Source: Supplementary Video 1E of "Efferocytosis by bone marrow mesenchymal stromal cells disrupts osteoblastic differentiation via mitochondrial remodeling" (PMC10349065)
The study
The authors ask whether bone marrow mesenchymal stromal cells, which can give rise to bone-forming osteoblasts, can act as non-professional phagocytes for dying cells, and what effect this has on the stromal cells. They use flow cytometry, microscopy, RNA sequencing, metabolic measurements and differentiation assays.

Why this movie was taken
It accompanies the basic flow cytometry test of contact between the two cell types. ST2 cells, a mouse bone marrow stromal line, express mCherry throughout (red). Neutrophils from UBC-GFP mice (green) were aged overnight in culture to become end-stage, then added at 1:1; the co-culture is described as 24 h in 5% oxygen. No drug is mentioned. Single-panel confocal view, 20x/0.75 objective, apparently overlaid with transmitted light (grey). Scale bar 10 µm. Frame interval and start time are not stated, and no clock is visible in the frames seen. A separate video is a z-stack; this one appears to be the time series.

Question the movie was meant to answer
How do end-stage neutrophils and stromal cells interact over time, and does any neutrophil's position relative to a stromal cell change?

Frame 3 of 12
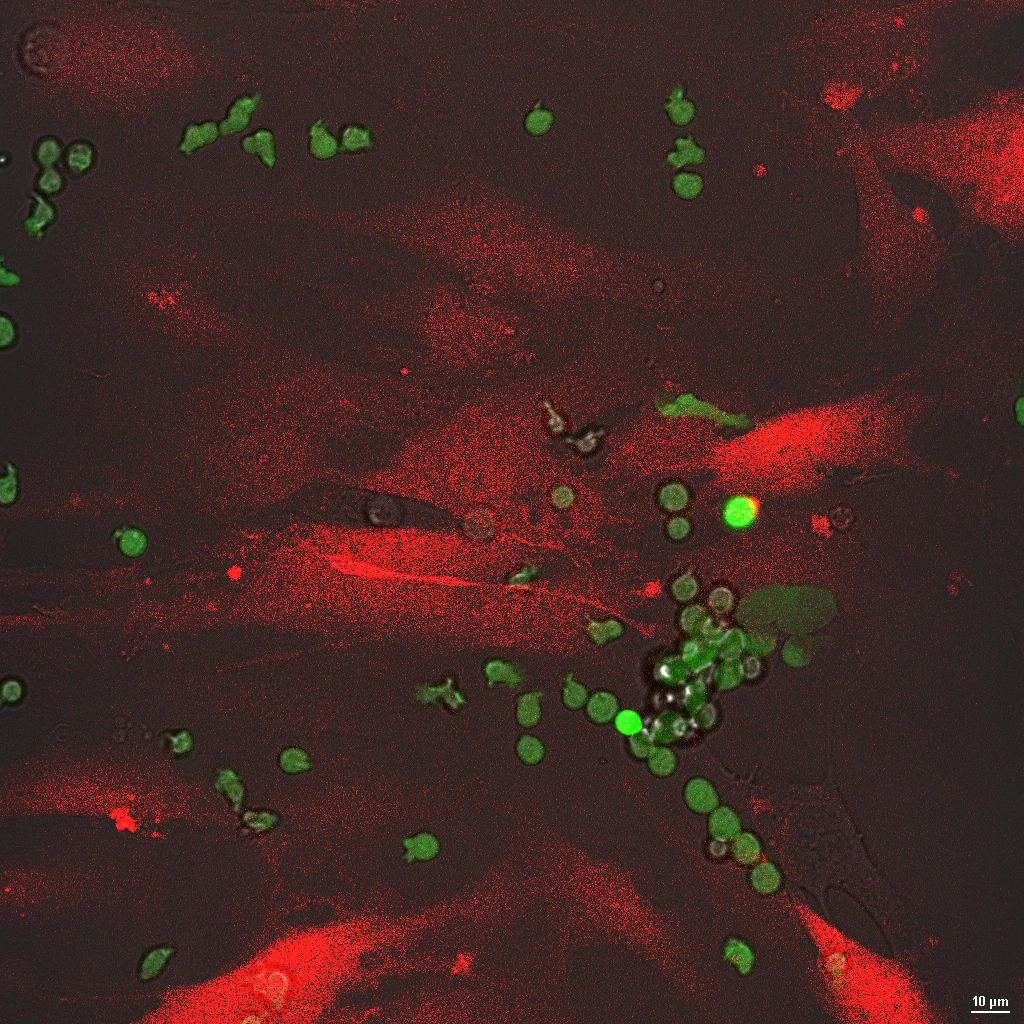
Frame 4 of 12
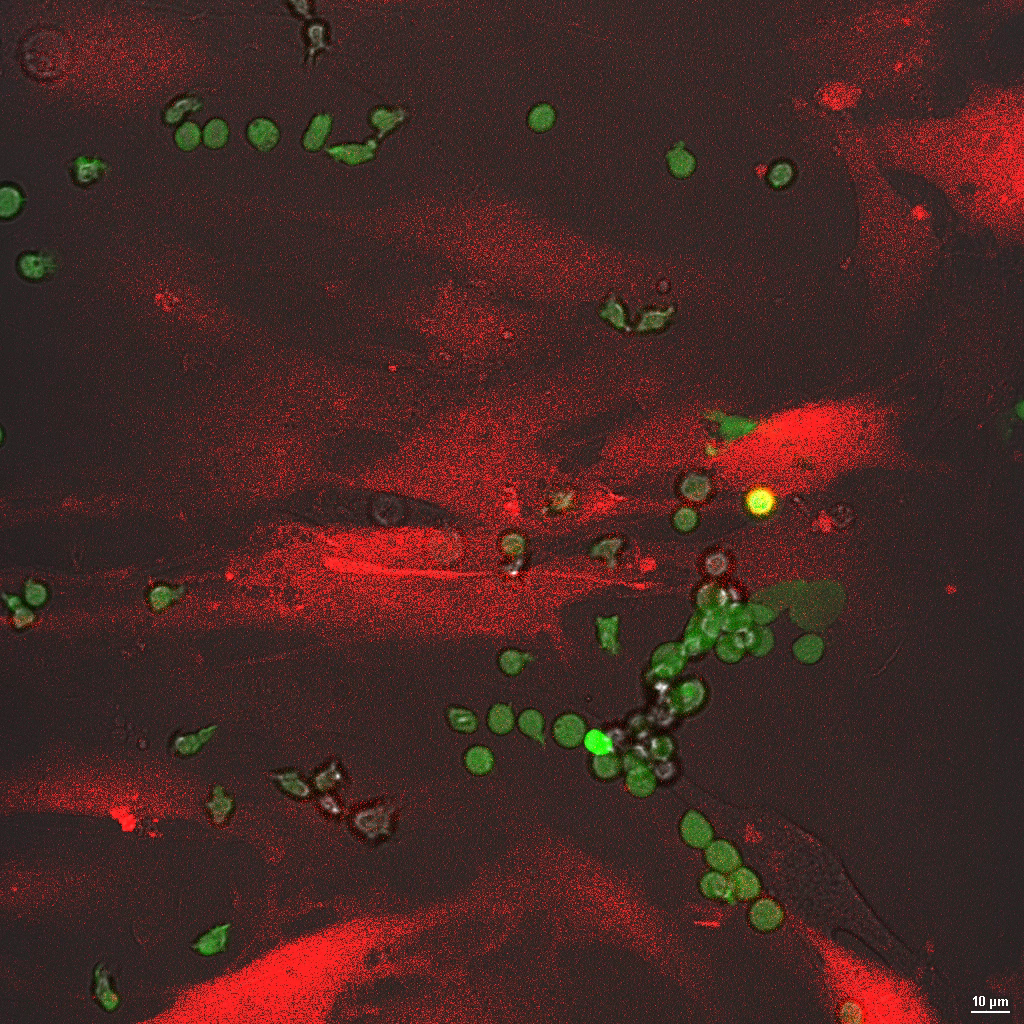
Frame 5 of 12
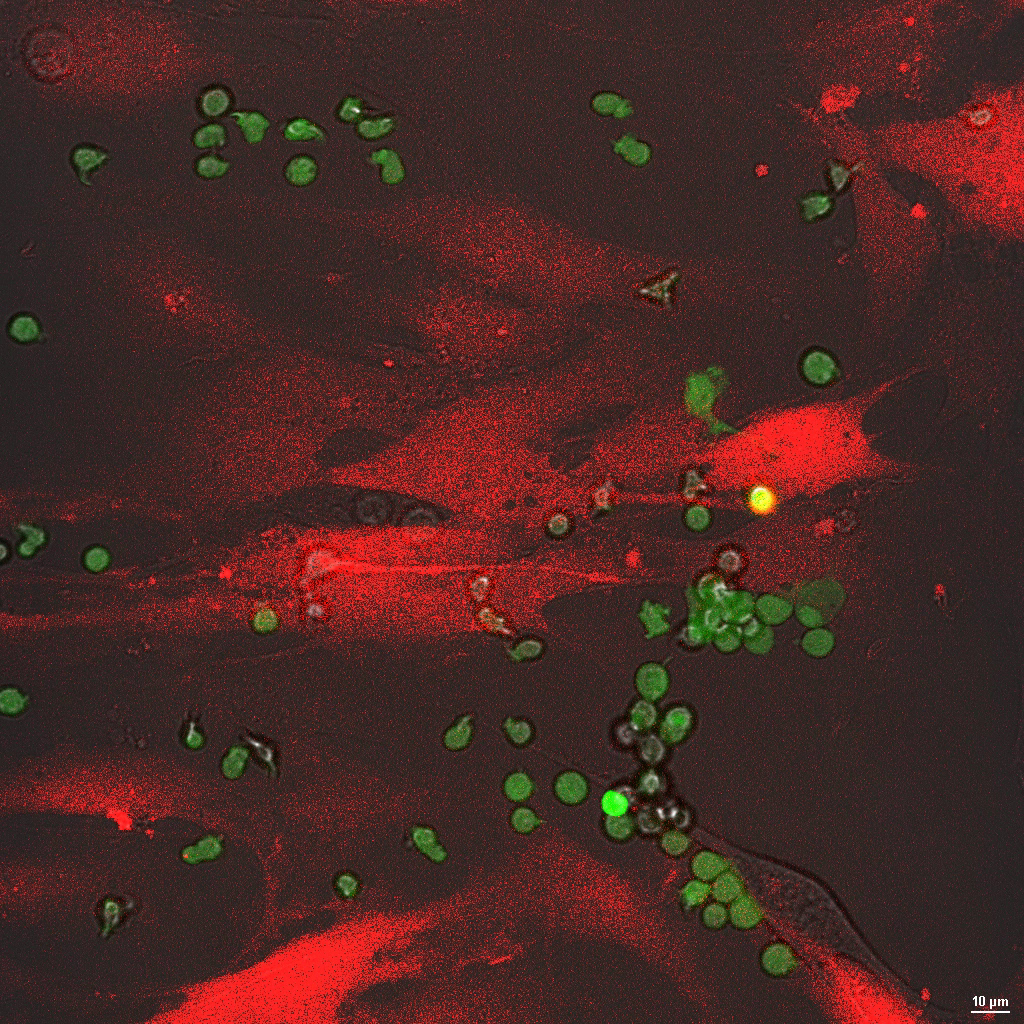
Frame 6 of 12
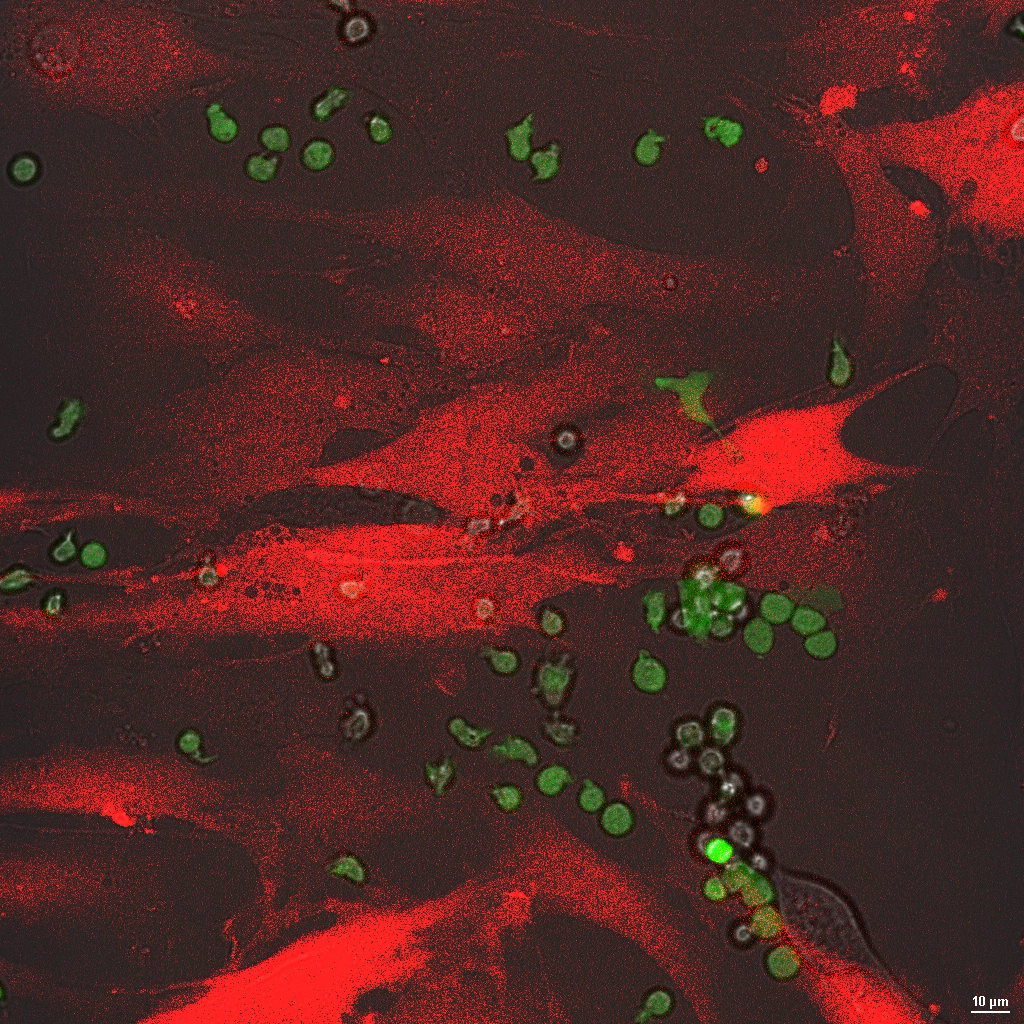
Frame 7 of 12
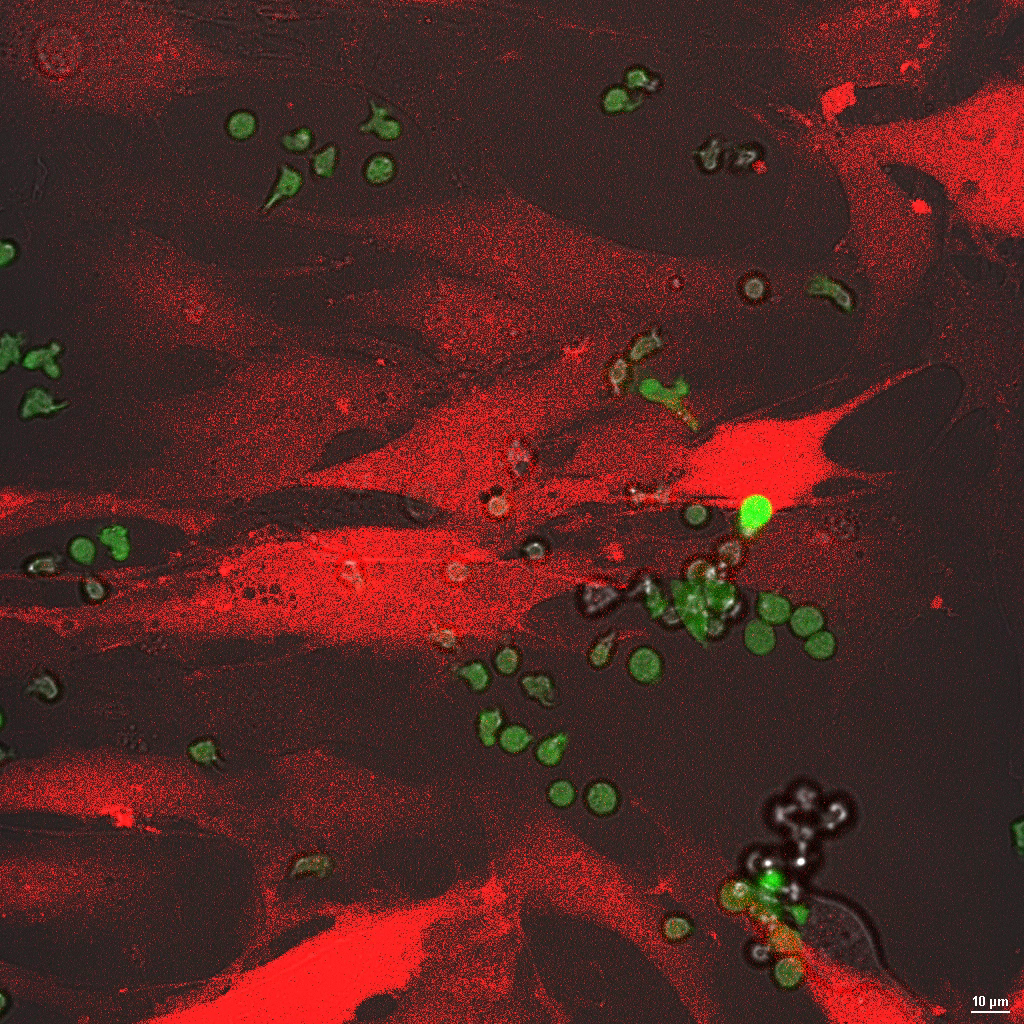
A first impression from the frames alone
Stromal shortening tows a neutrophil aggregate apart and piles it up. Seen: the chain and lower clump move together toward a retracting weakly labelled stromal cell, the clump's waist breaks and a compact pile forms; individual shifts reach about 30 µm. Inference: traction through adhesion to this cell, the neighbouring bright process or both. Stroma could thereby concentrate dying cells without engulfing them. A failing cell detaching passively would look similar.

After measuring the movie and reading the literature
Stromal cell rounds up, carrying attached neutrophils along
In one event, a bone-marrow stromal cell drew in and rounded up, possibly to divide, while a clump of neutrophils at its edge moved with it, broke away from the rest and ended heaped beside it.

Missing tests first. The movie cannot show which moved first, measure adhesion or force, or confirm division, and there is one event in one field with unknown frame interval. The only other movie has no time axis.

The observation itself is real. At lower right, round neutrophils lie along the edge of a thin, weakly mCherry-positive stromal cell and lead to a large neutrophil clump. Between frames 3 and 7 the cell withdraws, and the chain and lower half-clump shift with it. The field does not drift. A very bright neutrophil moves 16.2 µm at 74° and then 29.3 µm at 24°, while the cell's apex moves 12.9 µm at 69° and 22.5 µm at 24°. All 4 chain cells move 7-12 µm per frame in frames 3-5, like the cell's inner edge. All 6 marked clump cells move along the apex's direction in frames 5-6, and 5 of them turn as a rigid body. Two local controls move 2 µm or less.

Some measurements go the other way. The marker moved sideways in frames 3-4, the last chain cell stopped in frames 5-6, and a left neighbour with no visible contact moved 14 µm. Passive carriage remains the best reading, but flow or neutrophil motility may contribute.

Two parts of the interpretation change. First, the waist was not simply pulled from below: the lower border of the upper stroma also withdrew in frames 3-5 as the upper half-clump moved up, and the bright ST2 process retracted in step. Second, the reader's window ends at frame 10. The pale cell has then shrunk from about 950 to 364 µm²; it elongates, is cleft in frame 11, and in frame 12 is two granular bodies joined by a narrow neck, the upper one enlarging. This looks like mitotic rounding and cleavage. Without a DNA marker, interphase rounding or fragmentation remains open.

The source paper describes only uptake of a neutrophil elsewhere in the field; Figs 1 and 3 and Supplemental Figs 1-2 do not show this event. The ingredients are known: rounding cells can pull on neighbours, mitotic cells keep adhesion to adjacent cells, and MSCs can aggregate neutrophils. I found no report of stromal rounding moving a neutrophil aggregate, in a shallow search.

It is a clear but modest single example of a general mechanical effect. That it concentrates dying cells usefully is not shown.

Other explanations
1. Drift, flow or vibration. Against: field shift at most 0.5 px; 2 of 2 local controls moved 2.0 µm or less in frames 5-6. For: 1 left neighbour moved 14 µm without visible contact, and the lifted end swung in frames 6-7. 0.07 as main cause.
2. Neutrophil self-movement or swarming. For: many neutrophils in the field are polarised and motile, which could also explain the left neighbour. Against: clump and chain cells are round, and 5 clump cells moved as one rigid body. 0.12.
3. A failing cell detaching or fragmenting: leaves carriage intact but changes the cause of rounding. For: imaging is described as at room temperature; interphase rounding after de-adhesion resembles mitosis. Against: 2 large granular bodies in frame 12, the upper one larger than in frame 11, no blebs seen. 0.35 as cause of rounding.
4. The bright ST2 process as tractor. For: its tip withdrew in step (y 907, 932, 947 in frames 3-5) and 1 neutrophil riding on it moved 13.5 µm. Against: in frames 5-6 the clump follows the pale cell's apex; later red extension coincides with a field-wide red rise (37 to 47). Contributor 0.5, sole cause 0.1.
5. Focus change: explains the dark lifted look, not lateral shifts of 16-29 µm. 0.02.

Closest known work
Nearest opened: PMC7423972 (passages read), review: rounding mitotic cells may pull on neighbours, with forces measured in epithelial monolayers. Same: rounding moves attached cells. Left as new: the cargo is an aggregate of end-stage neutrophils on marrow stroma, in one event.
PMC10104879 (passages read): mitotic HeLa cells weaken matrix adhesion and strengthen adhesion to adjacent cells. Possible basis; no leukocytes.
PMC10165398 (passages read): interphase rounding resembles mitotic rounding, with retraction fibres. Supports rival 3.
PMC12518853 (passages read): MSCs and their supernatant make neutrophils aggregate (TNFα/ICAM-1). Same cell types; soluble signal, no mechanical transport.
Not opened, search result only: PMC7156918 (stromal CXCL1 and neutrophil aggregates), PMC13522565 (epithelial mechanics in apoptotic cell clearance), PMC4669815 and PMC4669813 (tethering receptors for apoptotic cells).
Ten searches found no report of stromal rounding relocating a neutrophil aggregate; they cover open titles and abstracts only.

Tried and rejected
Template matching of clump patches: low correlation and clear mismatches; used only for isolated round cells (NCC about 0.9). Field-wide neutrophil flow: too motile and sparse, peak bins of 2-4 pairs, so no flow estimate. Displacement gradient as evidence of stretching: rejected, a 32° rigid rotation fits 5 cells to 0.7 µm. Red-tip tracking after frame 5 and 'bright process extends': rejected, field-wide red rise. Repetition in Video 1F: not possible.

